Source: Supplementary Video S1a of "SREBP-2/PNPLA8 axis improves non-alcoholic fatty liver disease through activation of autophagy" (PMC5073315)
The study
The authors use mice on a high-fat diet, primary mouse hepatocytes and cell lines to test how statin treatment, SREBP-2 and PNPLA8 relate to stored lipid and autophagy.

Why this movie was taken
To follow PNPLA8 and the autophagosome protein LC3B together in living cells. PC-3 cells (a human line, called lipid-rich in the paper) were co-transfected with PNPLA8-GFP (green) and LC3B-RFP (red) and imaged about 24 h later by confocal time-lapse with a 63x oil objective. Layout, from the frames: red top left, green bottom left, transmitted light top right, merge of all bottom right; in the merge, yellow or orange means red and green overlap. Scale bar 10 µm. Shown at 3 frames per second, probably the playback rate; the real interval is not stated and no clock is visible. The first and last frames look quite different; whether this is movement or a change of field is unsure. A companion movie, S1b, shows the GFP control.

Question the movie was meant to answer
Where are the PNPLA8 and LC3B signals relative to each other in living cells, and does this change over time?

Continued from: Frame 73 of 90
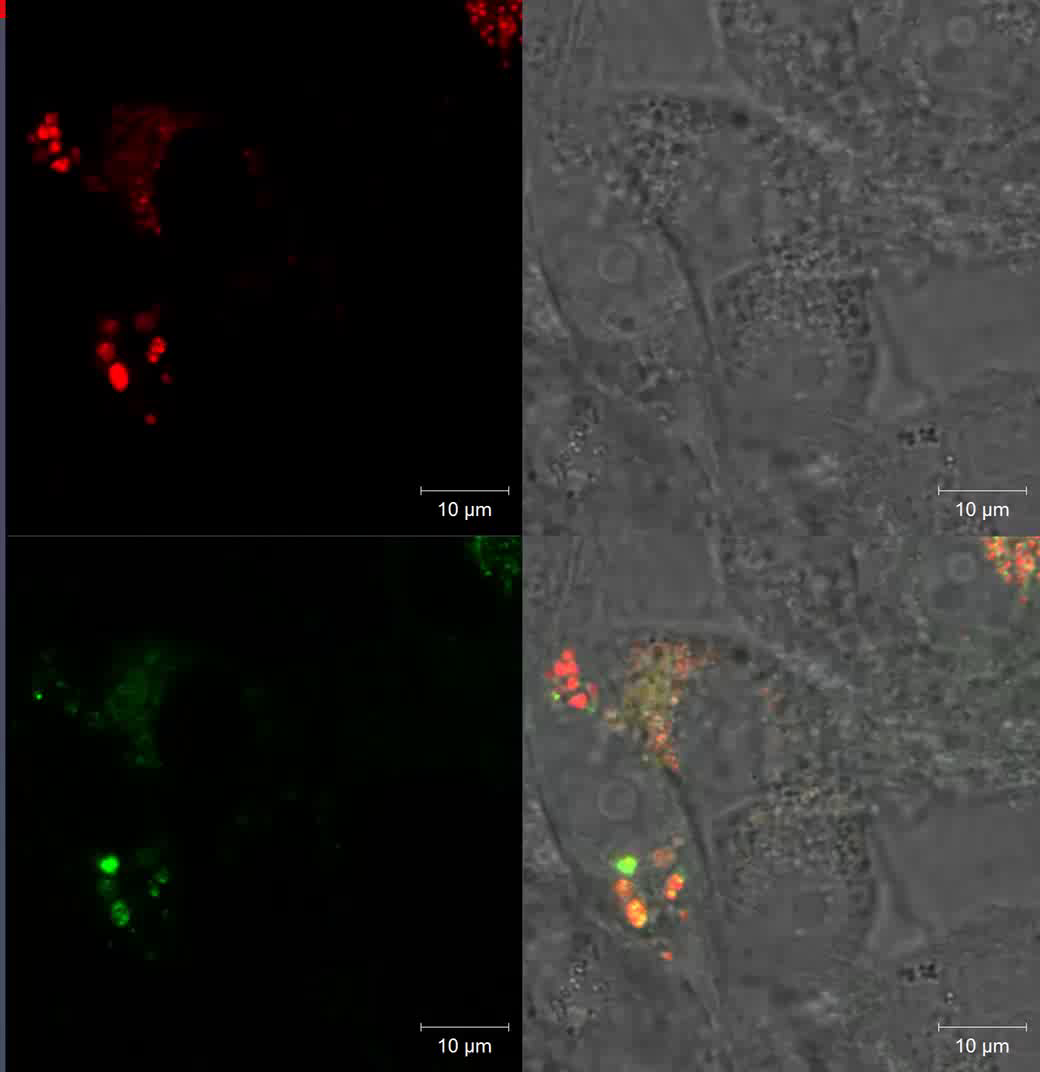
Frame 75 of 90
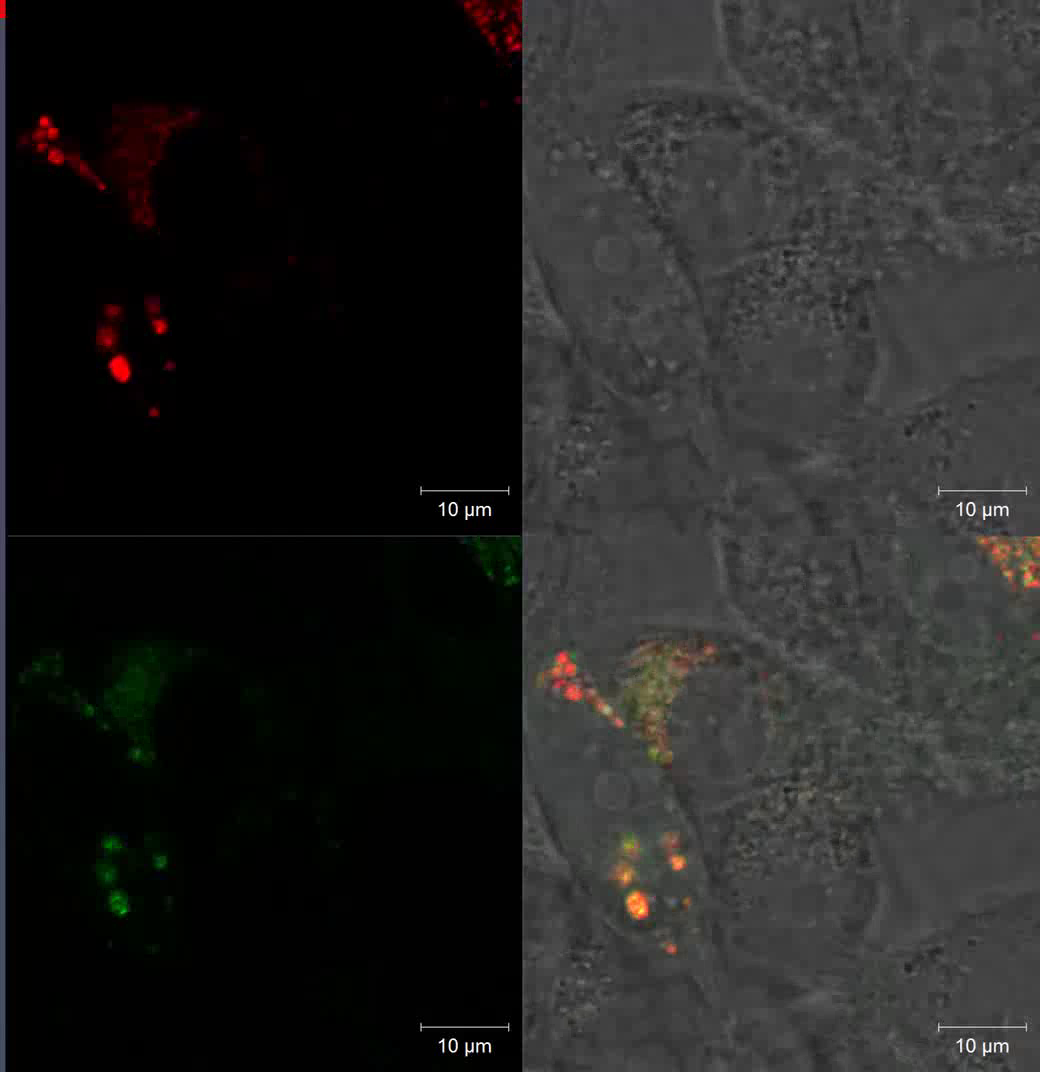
PNPLA8 drops sharply on the PNPLA8-rich body above the large oval, while its dim LC3B changes little. The body fades over two frames to less than half its former PNPLA8, leaving a patch with more even amounts of both proteins. The picture as a whole darkens, but the nearby oval keeps strong LC3B and an unchanged level of patchy PNPLA8, so the loss is local. A PNPLA8-bearing vesicle leaving or turning out of the plane fits better than dimming of the whole area. Opposite the oval, the small tight group now looks like one compact body, where PNPLA8 overlaps LC3B rather than sitting at its edge.

In the adjoining cytoplasm, LC3B forms a narrow trail about 5 µm long, running from the cluster toward the granular cell with PNPLA8 spots along it. This is probably a file of vesicles on a track, or a tubule; the cluster's bright marginal PNPLA8 spot is gone.

At the granular cell's tapered tip, LC3B puncta give way to PNPLA8-weighted puncta, so its spatial separation of the two proteins is not fixed.

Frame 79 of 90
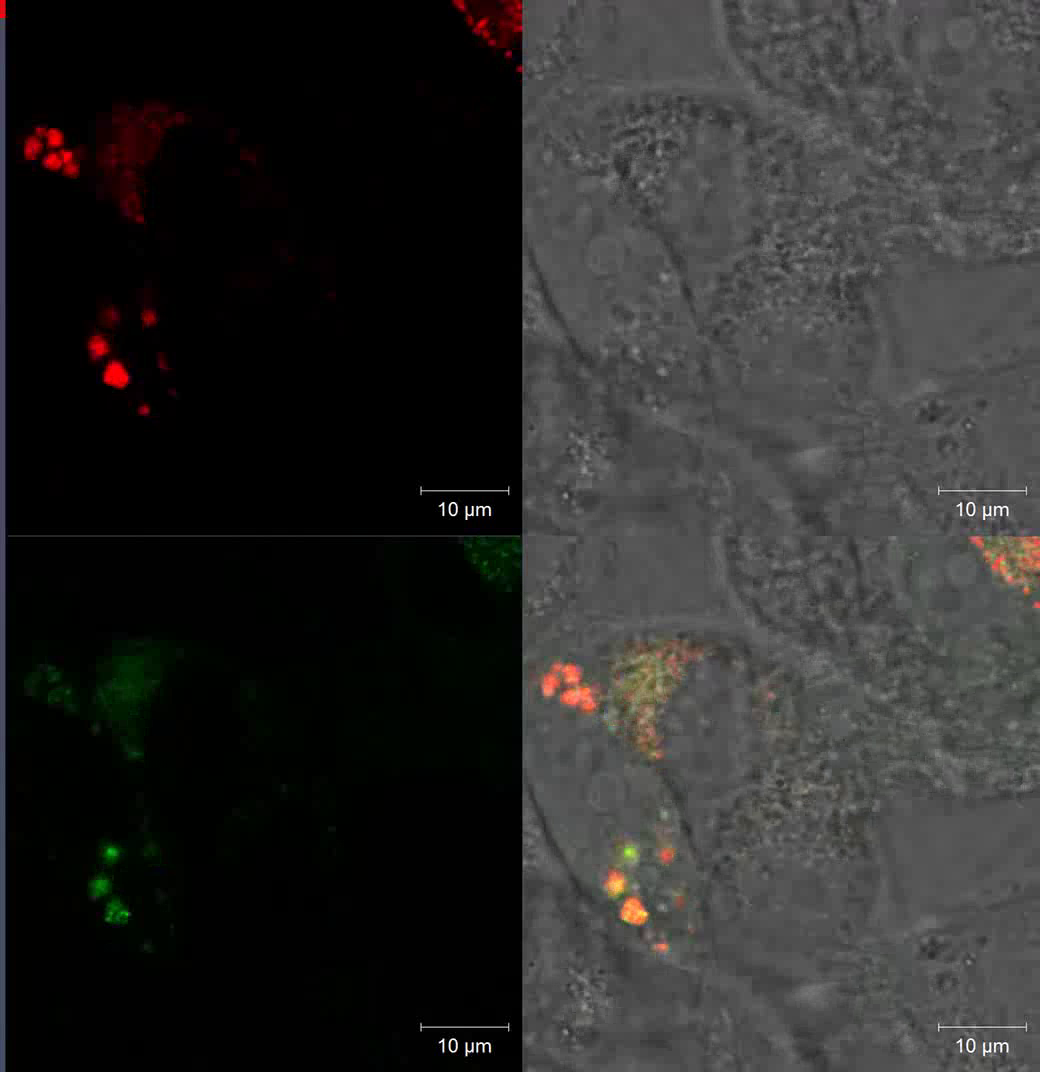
PNPLA8 builds up again on the body above the oval while LC3B there stays dim. The signal stays low for three frames and then rises by about half in one frame to a compact PNPLA8 focus about 1.5–2 µm across, so the loss in my last note was temporary. A PNPLA8-rich membrane repeatedly turning through the focal plane now seems at least as likely as a vesicle leaving. Just below it, a hazy body gains LC3B and keeps overlapping PNPLA8, while the oval becomes blunter with PNPLA8 still patchy. The compact body opposite changes the other way: it loses about a third of its LC3B and about two-thirds of its PNPLA8, so it ends mainly LC3B.

In the adjoining cytoplasm, the LC3B trail shortens between two frames, and its bodies draw into a cluster about 6 µm across. A PNPLA8 spot at its former tip stays behind, up to about 3 µm from LC3B, then fades. That fits separable vesicles on a shared track, although a retracting tubule remains possible. The granular cell's tip returns to mainly LC3B puncta.

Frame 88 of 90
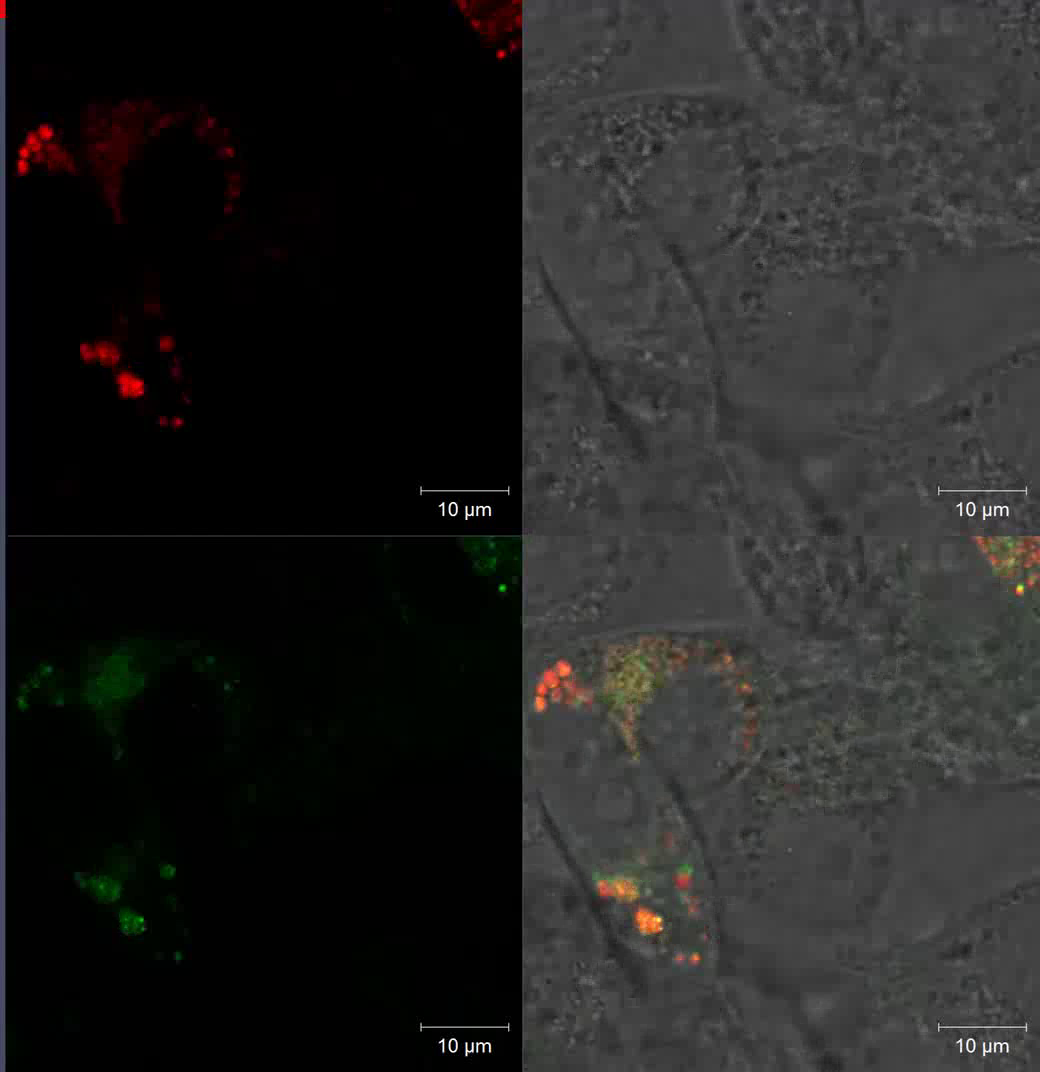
PNPLA8 stays on the two large LC3B bodies beside the lower nucleus, while the PNPLA8-rich body above them fades within a frame or two to haze, apart from a weak focus midway. Its signal clearly fluctuates, through focus or vesicle exchange. PNPLA8 remains patchy on the oval. For two frames its pattern is displaced by about 0.8–1 µm toward the oval's lower margin; LC3B then moves the same way over the next frames and the two coincide again, so this offset is better explained by the body moving between channel scans than by a change of contact. By the end a mainly LC3B body lies against the upper mixed one, and another LC3B body nearby has a PNPLA8 spot at its edge.

In the granular cell, LC3B puncta with little PNPLA8 appear along the far side of the nucleus and persist. Faint traces were already there and the nuclear outline sharpens, so focus probably reveals an existing perinuclear population.

In the adjoining cytoplasm, the LC3B cluster loosens, regroups and ends as an arc carrying several small PNPLA8 spots. An outer spot holds both proteins midway, so contact remains partial and changeable.

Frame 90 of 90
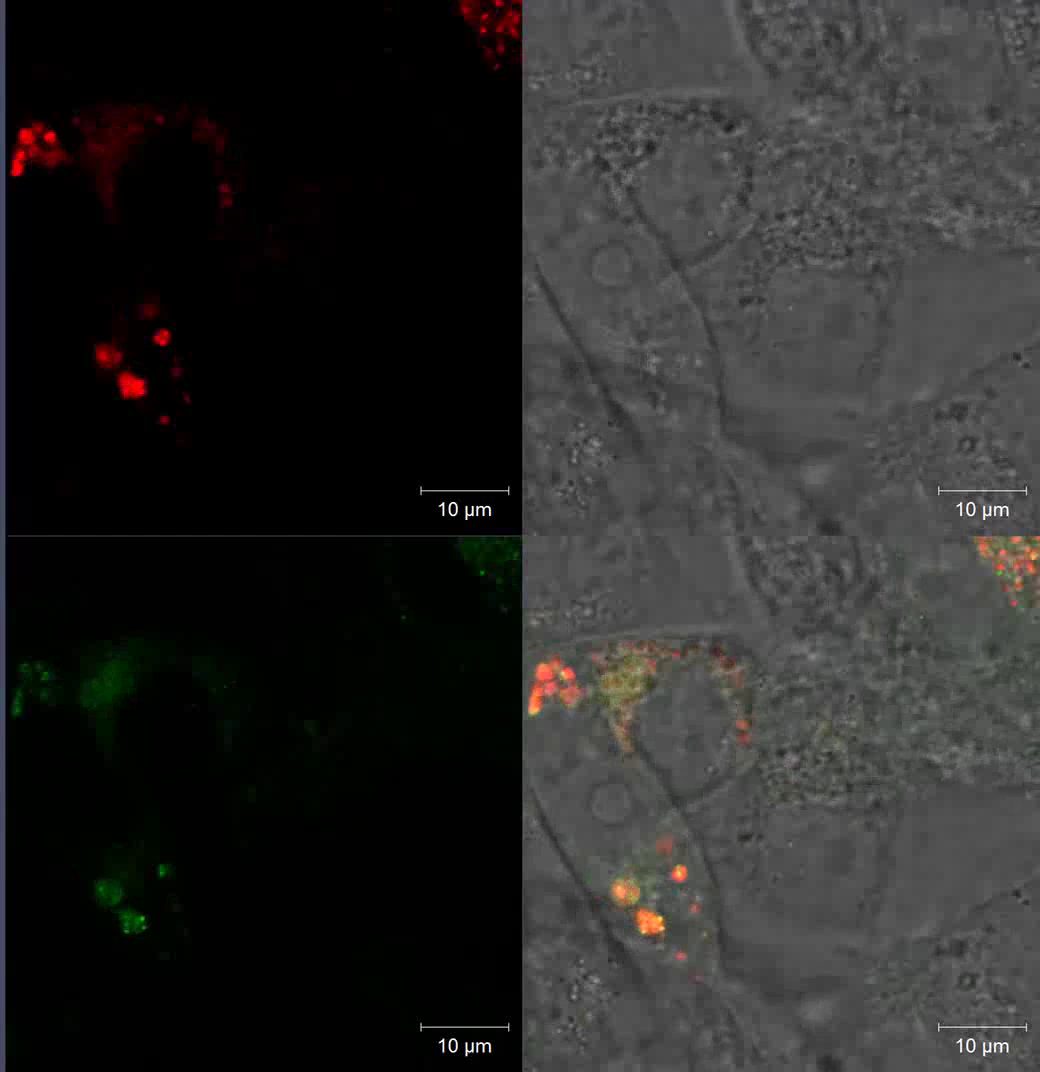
PNPLA8 and LC3B end the movie still together on the two large bodies beside the lower nucleus, while smaller partners keep changing. The LC3B-rich companion against the upper body is gone within one frame, so that contact was brief or left focus. The upper body rounds to about 3 µm, with PNPLA8 partly outlining it and LC3B across the same area, again suggesting a vesicle surface or tight cluster. Nearby, the PNPLA8 spot at an LC3B body's edge comes to overlap it, through closer docking, rotation or less offset between scans. Two lower puncta lose most PNPLA8, and one nearly disappears.

The adjoining cytoplasm's arc packs into a cluster with small PNPLA8 spots. In the granular cell, several far-side perinuclear LC3B puncta dim, so not all persist in view.

Overall, the movie supports lasting association on some structures and changeable, partial contact on others. It does not show lipid cargo, fusion or autophagic flux.

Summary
In PC-3 cells, LC3B that joins autophagic membranes concentrates into bodies, and this movie follows how PNPLA8 associates with them. At frame 1, a compact body about 1 µm across and a few puncta carry both proteins, partly offset. By frames 25–40, larger bodies beside the lower nucleus share both. From frames 42–57, LC3B bodies become more numerous and form a chain there, while PNPLA8 is strong on only a few sites and comes and goes on others. Total LC3B signal in view rises roughly fourfold between frames 30 and 64, then levels off. From frames 59–79, LC3B bodies at the opposite end of that nucleus, which later frames place inside the same cell outline, gather, spread into strings and regather, with PNPLA8 mostly as small foci on or beside them. A PNPLA8-rich, LC3B-poor body brightens by frame 73, then fluctuates. At frame 90, two large bodies still carry both proteins. This fits a lasting association on some structures and changeable docking on others, probably by moving vesicles. Cell movement, focus and frame-to-frame brightness changes contribute, and the real interval is unknown.

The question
The movie answers this partly. PNPLA8 and LC3B overlap or adjoin on many structures, most clearly on the elongated body at frame 57, the large oval at frame 73 and the two large bodies at frame 90. Across the movie PNPLA8-GFP at LC3B puncta is typically about three times its local surroundings. In the control movie GFP alone fills cytoplasm and nucleus and is not enriched at LC3B puncta (about 1.0 times), so GFP itself does not explain the pattern; that movie is at lower magnification, so weak enrichment could be missed. Overlap is incomplete: frame 40 shows offset foci, and frame 73 shows a PNPLA8-rich body with dim LC3B beside LC3B-rich bodies with little PNPLA8. The relationship changes over time, but there is no steady trend towards greater overlap. Some offsets look like movement between channel scans: at frames 85–86 PNPLA8 on the oval lies about 1 µm to one side, and LC3B then moves the same way. The movie cannot show direct binding, lipid cargo or flux, and overexpression could influence the pattern.

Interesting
1. Large LC3B bodies, 2–3 µm across, become prominent later (frames 57–90). They could be autolysosomes in which acid-stable RFP accumulates, tight vesicle clusters or overexpression aggregates. LC3B clusters also form in the GFP control, so PNPLA8 is not needed for clustering. I am fairly sure of the change in view, but unsure that the cells made new bodies, because the cells slide about 17 µm across the field. Z-stacks, LAMP1 labelling, a lipidation-defective LC3B and bafilomycin would help separate these.

2. PNPLA8 sometimes appears as a rim, patches or edge focus with LC3B across the same body (frames 25, 71, 90). This could mean PNPLA8 on an outer membrane or lipid-droplet surface, where its GFP would escape acid quenching. Confidence is moderate to low: resolution is limited and LC3B saturates on the oval, hiding its own pattern. Simultaneous two-channel super-resolution with lipid dye, or correlative electron microscopy, could test it.

3. A body rich in PNPLA8 but poor in LC3B brightens, fades and recovers (frames 69–84), while PNPLA8 on the oval beside it stays nearly level through frame 79, so the fluctuation is local. Other work places PNPLA8 at mitochondria and peroxisomes (PMC8146845) or mitochondria and ER (PMC11527321), so it could be such an organelle contacting autophagic bodies, or one membrane crossing focus. The cause is uncertain. In mouse podocytes loss of PNPLA8 raises autophagy (PMC11527321), so co-localization alone does not say that PNPLA8 promotes it. Organelle markers with fast volumetric imaging of endogenously tagged PNPLA8 could decide.

